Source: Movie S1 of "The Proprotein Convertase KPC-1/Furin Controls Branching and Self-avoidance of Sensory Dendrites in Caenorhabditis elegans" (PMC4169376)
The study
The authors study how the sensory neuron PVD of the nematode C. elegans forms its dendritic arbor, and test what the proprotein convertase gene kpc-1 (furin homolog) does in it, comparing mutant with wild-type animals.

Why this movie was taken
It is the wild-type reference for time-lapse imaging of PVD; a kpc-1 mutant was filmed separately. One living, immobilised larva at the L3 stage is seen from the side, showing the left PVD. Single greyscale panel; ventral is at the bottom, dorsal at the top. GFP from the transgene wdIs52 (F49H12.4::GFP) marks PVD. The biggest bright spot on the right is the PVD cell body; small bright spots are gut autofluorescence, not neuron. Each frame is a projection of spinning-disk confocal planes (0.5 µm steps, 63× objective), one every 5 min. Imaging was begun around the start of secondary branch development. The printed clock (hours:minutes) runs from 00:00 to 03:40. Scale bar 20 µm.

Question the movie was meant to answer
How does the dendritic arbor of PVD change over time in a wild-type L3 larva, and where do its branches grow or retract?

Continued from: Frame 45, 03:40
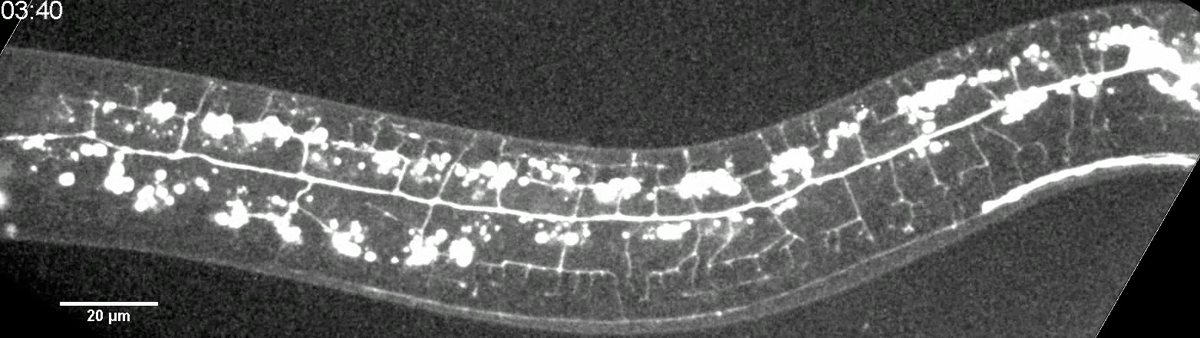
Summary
PVD builds a receptive field between epidermis and muscle in order: primary, secondaries, sublateral tertiaries, then outward quaternaries. In other work, dendritic DMA-1 reads epidermal SAX-7 and MNR-1 with muscle-derived LECT-2 [PMC5079751], which probably stabilises tips on these tracks. This larva starts at 00:00 with a complete primary, many secondaries and partly built tertiaries. Ventral mid-body secondaries reach sister branches at 00:25. One withdraws by 00:30 to leave about 5 µm, and extends again by about 4 µm at 01:10-01:40; another pair stays joined until 01:00 and then runs side by side. Ventral prongs lengthen from 00:55, and a ventral comb of at least five stands by about 01:30 and seven by 02:05. Dorsal quaternaries multiply over the same period. From about 01:25 some quaternary tips turn along the body axis, and one such strand reaches 12 µm by 02:35. Later the neuron mainly refines ends, and a T-shaped dorsal quaternary is largely lost by 03:40. The primary and most secondaries persist throughout. Body roll, focus changes and gut granules obscured some tips.

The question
The movie answers this largely. PVD adds lasting growth at the ends of its arbor: ventral tertiaries advance between 00:00 and 00:45, a secondary fills the mid-body gap by 01:40, quaternaries grow outward on both sides (compare 00:45, 01:30 and 02:25), and their tips then spread lengthwise. Retraction is local and affects fine branches: a secondary tip at 00:25-00:30, a hooked stub on the primary that lasts from 00:15 to 01:25, withdraws, regrows and is gone by 01:50, and one dorsal quaternary from 03:30. No large retraction of a main branch is clear. Several branches part after meeting, which fits self-avoidance, but five-minute projections cannot prove contact or give retraction rates, and this is one animal. KPC-1's role needs the mutant.

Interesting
1. The secondary that filled the ventral gap is the one that had withdrawn from its sister at 00:25-00:30. Recoil may redirect a branch into free territory and so help tile the arbor. The sequence is fairly certain, the cause a guess. Film this step every 15-30 s in wild type and in *unc-6* or *unc-40* mutants, whose contacting tertiaries often fail to retract [PMC6605669], and score contact, recoil and gap filling.

2. The stub stayed hooked beside the primary for about 70 minutes before it was lost. In other work SAX-7 is also enriched around the seam cells near the primary, and without KPC-1 excess DMA-1 traps branches there [PMC4811766]. The stub may be a wild-type branch briefly caught in that zone. Moderately sure of the event, from one site; the cause is a guess. Film tagged DMA-1 and SAX-7 at such stubs, with and without KPC-1.

3. The comb's prongs keep fixed places about 3.5 µm apart, and some tips later run lengthwise. Spacing may follow the SAX-7 stripes along which quaternaries grow [PMC5079751]. The spacing is well supported and not a roll, because the comb's tertiary stays 9-10 µm from the nerve cord. Image PVD with SAX-7 and muscle markers, and see whether prongs start on stripes.

